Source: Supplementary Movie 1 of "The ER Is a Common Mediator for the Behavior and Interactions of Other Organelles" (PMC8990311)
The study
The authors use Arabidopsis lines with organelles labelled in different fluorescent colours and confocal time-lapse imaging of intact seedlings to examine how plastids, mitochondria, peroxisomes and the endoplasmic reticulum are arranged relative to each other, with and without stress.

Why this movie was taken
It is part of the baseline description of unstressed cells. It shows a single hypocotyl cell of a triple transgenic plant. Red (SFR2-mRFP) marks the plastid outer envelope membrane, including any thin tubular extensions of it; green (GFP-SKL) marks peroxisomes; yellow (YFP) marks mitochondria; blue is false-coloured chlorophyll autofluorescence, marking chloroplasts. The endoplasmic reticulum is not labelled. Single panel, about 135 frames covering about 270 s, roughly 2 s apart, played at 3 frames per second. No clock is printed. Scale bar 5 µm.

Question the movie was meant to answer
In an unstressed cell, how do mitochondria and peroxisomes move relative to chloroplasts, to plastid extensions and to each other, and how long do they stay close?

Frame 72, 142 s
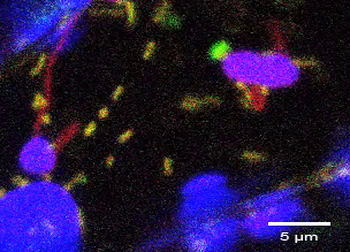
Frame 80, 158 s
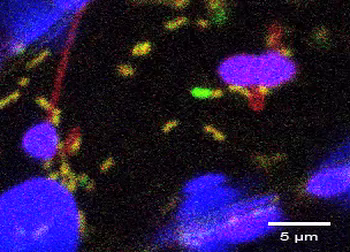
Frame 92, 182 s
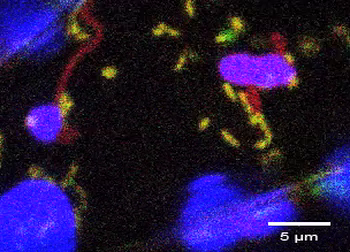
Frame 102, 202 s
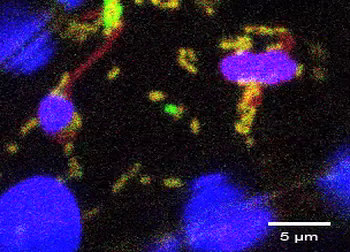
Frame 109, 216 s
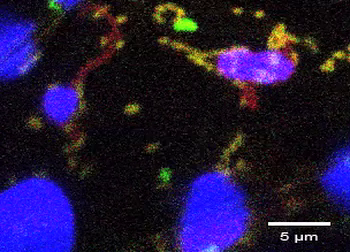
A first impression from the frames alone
The second stromule's end stays roughly in place while its chloroplast moves past it, turning the stromule into a trailing tether. Seen: from about 130 s to 270 s the far end of this extension stays within roughly 1.5–2 µm in the cell, while the chloroplast body moves several µm away. At 142 s the tubule points forward and sideways. It points sideways at 154 s, is a broad triangular stub at 176 s, and trails behind the body by about 202–270 s. The angle between the two stromules opens from well under 90° to nearly opposite. The notes called this retraction; much of the late shortening could instead be the body closing on, then passing, a held tip. Inference: the tip is anchored to ER, actin or plasma membrane, and the attachment point slides over the envelope or the body rolls. A front stromule plus a rear anchor could also explain the stall at about 216–250 s, when the body becomes pointed toward its tail.

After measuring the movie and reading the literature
Chloroplast's front tubule becomes its trailing tail
In one plant cell, one small chloroplast moved about 6 µm while the end of one of its two thin membrane tubules stayed within about 2 µm of its usual place, so that a tubule that first pointed forward ended up trailing behind.

Stromules are thin tubules of the chloroplast envelope. In this hypocotyl cell one small chloroplast has two. The first reader proposed that the shorter one's end stays roughly in place while the chloroplast moves past, turning it into a trailing tether. This is one event in one chloroplast (1 of 1), and no other movie shows the reversal (0 of 4).

The limits come first. No z-stack exists, so the late tail cannot be proven to be the early stromule: between frames 86 and 124 it is a short broad stub and then dim. The holder of the tip is unlabelled, and tension was not tested.

What is seen is nevertheless clear. From frame 72 the body travels 6.0 µm; the tip shifts 1.9 µm, or 2.2-2.6 µm under nine other settings. Tip steps do not follow the body: coupling is -0.33 to -0.45, and remains negative after drift correction. The same measure gives about +0.7 in frames 1-60, when the tubule does move with its chloroplast. A tubule carried along would give 1.04, and a rigid in-plane roll 0.71.

Several measurements go against the original wording. The tip creeps backwards by nearly 3 µm along the travel line before frame 131. Early shortening includes true tip withdrawal, and the late tail grows again. The two bases were already 107-125° apart early and narrowed before opening to about 150°; only the shafts were nearly parallel. In frames 79-86 the base lies about 40° beyond the tip with the tubule folded along the flank, which a taut tether would not do. The stall at frames 111-121 is real, but the body does not become measurably pointed.

The best reading is a loose external hold, or slow backward pull, on the tip region while the body advances along its first stromule and turns. Both bases turn clockwise, the second about twice as far; sliding on the envelope and a tilted roll remain equally open.

Held tips are ordinary here. In Video 3, 3 of 3 tracked plastids strayed 4-5 µm while their tips strayed 1.3-2.2 µm, one of them weakly, and a fourth looks alike.

None of the paper's figures shows this, nor do the passages read. Actin-anchored tips and stromule-led movement are published (PMC5815851), as are ER pulling and rotation (PMC10726010). What remains is a single leading-to-trailing example of known anchoring; a z-stack series with ER and actin markers would test it.

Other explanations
1. The old tubule shortens to a beak and a different rear tubule grows. For: genuine withdrawal to frame 71, 1.4 µm stub at 91-101, dim frames, angle jump at 108-112. Against: red material in every viewed frame and a mostly steady bearing change. About 30%.
2. Rigid in-plane roll only. Tested and rejected: predicts coupling 0.71 and tip shift 3.79 µm; observed about -0.4 and 1.9-2.6 µm. A roll about a tilted axis is not excluded; about 35% that no sliding on the envelope is needed.
3. Base drawn round by a taut rear anchor (reader's version). For: relative base angle opens by 65-80°. Against: base ahead of the tip in 79-86, backward creep. About 20% as main cause.
4. Tip actively pulled backwards by ER or a motor, rather than passively held. For: coupling negative, tail regrows backwards 106-131. Untested; about 30%; a variant of external hold.
5. Drift or focus. Drift correction leaves coupling negative; focus loss does dim the tubule. Under 5% for the whole effect.
(Rivals 2-4 overlap with the main reading and do not sum to 100%.)

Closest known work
Nearest, opened in passages: PMC5815851 (Kumar 2018). Same: actin anchor points hold stromule tips; a tip stays put for many minutes while the body is then drawn in; chloroplast movement follows stromule direction, also without immune induction; tips move sideways; stromules extend in opposite directions. Differs: N. benthamiana epidermis, cytoskeleton labelled. Left as new: one case where the tubule changes from leading to trailing as its base moves relative to another stromule's.
PMC10726010 (2023; opened in passages). Same: ER contacts pull and shape stromules; large chloroplasts oscillate and rotate, attributed to several ER pulls. Differs: no leading-to-trailing tubule in passages read.
PMC4719081 (review, opened in passages): stromules retract to beaks, like the stub stage.
Not readable: PMC3091094 (stromule branching and ER). Gunning 2005 ('...retraction, tensioning, anchoring...') seen only as a reference title; it may already show this.

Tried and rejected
Segmentation merged the small and large chloroplasts near frame 66; those frames were interpolated. The farthest-from-base tip measure of a check flips sideways on the broad stub (frames 84-104); radial trackers were used instead. The first Video 3 tip detector jumped (coupling 0.39 for one plastid); the replacement follows the tip locally, which itself favours small steps, so Video 3 tips were also checked by eye. Couplings during the stall are meaningless because the body hardly moves. Pointed body: not supported. Rim mitochondria as rotation markers: rejected, they move on their own. Rigid in-plane roll: rejected.

